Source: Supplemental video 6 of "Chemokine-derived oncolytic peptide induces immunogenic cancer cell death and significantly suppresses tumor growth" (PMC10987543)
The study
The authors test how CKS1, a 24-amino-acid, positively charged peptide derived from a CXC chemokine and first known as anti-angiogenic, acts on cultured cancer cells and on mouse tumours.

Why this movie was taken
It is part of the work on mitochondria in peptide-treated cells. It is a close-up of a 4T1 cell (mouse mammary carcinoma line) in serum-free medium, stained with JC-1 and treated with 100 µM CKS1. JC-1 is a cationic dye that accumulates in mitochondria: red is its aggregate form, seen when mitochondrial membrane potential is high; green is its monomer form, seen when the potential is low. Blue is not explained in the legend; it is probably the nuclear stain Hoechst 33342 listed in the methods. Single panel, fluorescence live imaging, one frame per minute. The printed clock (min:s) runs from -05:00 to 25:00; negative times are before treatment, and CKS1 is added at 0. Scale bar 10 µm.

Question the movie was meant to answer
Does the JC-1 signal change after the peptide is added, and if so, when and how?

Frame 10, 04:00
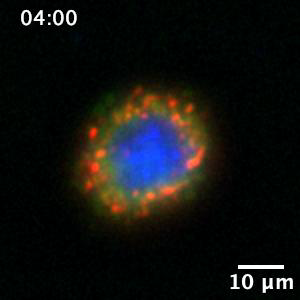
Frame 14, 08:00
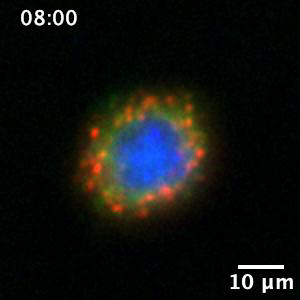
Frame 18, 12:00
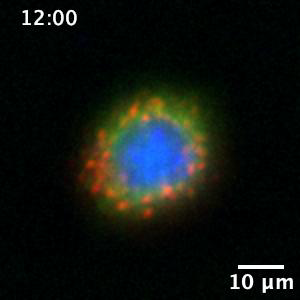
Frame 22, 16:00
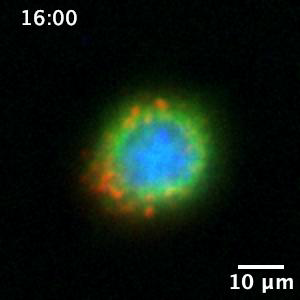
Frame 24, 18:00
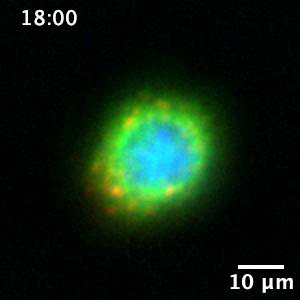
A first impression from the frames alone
Depolarisation crosses the cell from one flank to the other on a minute scale, starting on the side that faltered first. Seen: the beaded perinuclear clumps on one flank fade from about 03:00-08:00. The diffuse monomer rise is first clear at that end at 12:00-15:00, and mitochondria there turn mixed or mostly monomer by 15:00-16:00. The opposite flank still carries an aggregate cluster at 16:00 and loses most of it by 17:00-18:00. The same side is therefore vulnerable in both the slow and the fast phase. Inference: roughly 20 µm is crossed in one to a few minutes, on the order of 10 µm/min. Established: regenerative calcium waves and small-molecule diffusion cross a cell of this size in seconds. A single calcium pulse acting at once everywhere therefore fits poorly. A slowly advancing, strongly binding peptide, mitochondrion-to-mitochondrion propagation (such as ROS-induced release, known in cardiomyocytes), or a side-to-side gradient in tolerance fits better. Only one cell is shown and focus is not controlled.

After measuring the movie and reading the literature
One side of the cell fails first
In one peptide-treated cancer cell the mitochondria on one side lose their charge signal minutes before those on the other side, but the data look like overlapping uneven declines ending in a nearly cell-wide collapse, not a wave travelling at a fixed speed.

First, what could not be tested: the movie has no 3D focus control, no membrane or peptide marker in the same cell, and no water-only JC-1 control. The order below is seen clearly in 1 of 1 cells; its cause is open.

After correcting for a stage drift shared by neighbouring cells, the two sides of this 4T1 cell do not lose their JC-1 aggregate signal together. Red beads on the right and upper-right flank fade from about 3-7 minutes after CKS1, and reach half contrast near 13 minutes. The lower-left flank holds until about 15 minutes and reaches half at about 17 minutes (strongest beads) or 21-22 minutes (overall contrast). Green monomer signal also rises first on the early flank: its centroid swings that way at 13 minutes and returns by 19. The order survives registration on nucleus, red channel or outline, and is weaker when green is registered on itself. Early-flank beads stay sharp while they fade, which speaks against simple defocus. Tilt and shape change remain possible.

The claim of a crossing at about 10 µm/min is not upheld. A plane fit does return 11 µm/min for green, but the lag falls from 3.4 to 1.8 to 1.3 minutes as the threshold rises, and each flank declines over about ten minutes. Overlapping slow declines, ending in an almost cell-wide collapse at 15-18 minutes, describe the data better than a front. That collapse falls where the paper's calcein curve begins to drop, so general membrane failure is a reasonable but inferred cause.

The other movies give mixed evidence. In movie 7 one independent spindle cell switches at both ends within about 0.2 minutes in the fast phase, so that part repeats in 0 of 1. Earlier, its upper-right end had lost more red than its lower-left end. This is the same direction as in the main cell, which could mean a shared cause in the field, such as tilt or flow, as readily as biology. In movie 1 tagged peptide rises in all outer sectors of one cell in the same 10-second steps, against a slow cytoplasmic peptide front. Modelled cardiac waves cycle in 3-5 seconds and repolarise, a poor match.

The paper reports the whole-cell switch and shows this cell at four times in Fig. 4B without comment on order. What is left as new is the side-to-side order, in one cell. The decisive test is fast 3D imaging with TMRM and a membrane-integrity dye over many cells, asking whether local leak predicts the first flank to fail and whether direction varies between cells.

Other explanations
1. Tilt, focus, shape or another field-wide cause producing the order: about 27%. For: stage drift and jump, falling nuclear texture, channel offsets, and the same upper-right-first direction in main cell and spindle. Against: bead sharpness on the early flank is kept, the green dipole is transient, order survives three of four registrations fully.
2. Mitochondrion-to-mitochondrion propagation (ROS-induced ROS release): about 8%. For: ordered loss. Against: slow overlapping declines without a front; spindle ends join the fast phase together; the cardiac model in PMC7519669 describes depolarisation plus repolarisation cycles of 3-5 s. ROS not measured.
3. Slow peptide front through the cytoplasm: about 7%. Against: in the 1 cell of movie 1, FITC-CKS1 rises in all eight outer sectors in the same 10 s steps, from 16-20 at 370 s to 72-89 at 400 s. This is a different cell with tagged peptide. Peptide acting on one side of the plasma membrane is not excluded.
4. JC-1 artefact (bleaching, bleed-through) alone: about 3%. No red fall in the five pre-treatment frames; nuclear red rises only 26 to about 37 while nuclear green triples.
A single cell-wide trigger (calcium or other) acting on unequally tolerant regions remains possible; calcium was not measured.

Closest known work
Nearest opened: PMC10987543 (source, passages and Figs 3, 4): same cell, same red-to-green switch; only the side-to-side order within the cell is left as new. PMC7519669 (opened, passages): depolarisation waves in cardiac mitochondria; same idea of ordered loss, but model cycles of seconds that repolarise. PMC4694939 (opened, passages): the oncolytic cationic peptide LTX-315 enriches in mitochondria and dissipates potential, measured at 6 and 24 h; no subcellular time order in the passages read. PMC2813265 (term search only, no match; abstract): reaction-diffusion model of ROS-induced ROS release. Not opened, abstracts only: PMC8695256 (LL-37 enters within 20 min and associates with mitochondria) and PMC4352766 (minority MOMP: mitochondria in one cell need not fail together; outer-membrane event).

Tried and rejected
Constant-speed plane fit: 11 µm/min for green at 50% (r2 0.72), rejected as a speed because lag depends on threshold and the red/green fit gives 5.6 µm/min. Whole-field timing in movie 7: many regions cluster near 8 min, with a field-wide green step at 9 min and display clipping, so not used as biology. Field phase-correlation drift in movie 7 disagreed with nuclear centroids; centroids used. Spindle inner segments have scattered half-times (red 17.1, 15.3, 18.4 min; green 15.5, 16.3, 16.4), so only ends were compared; its 12-14 min baseline tests the fast phase only. Movie 5 (calcein field) was viewed, not quantified; movie 4 was viewed only.

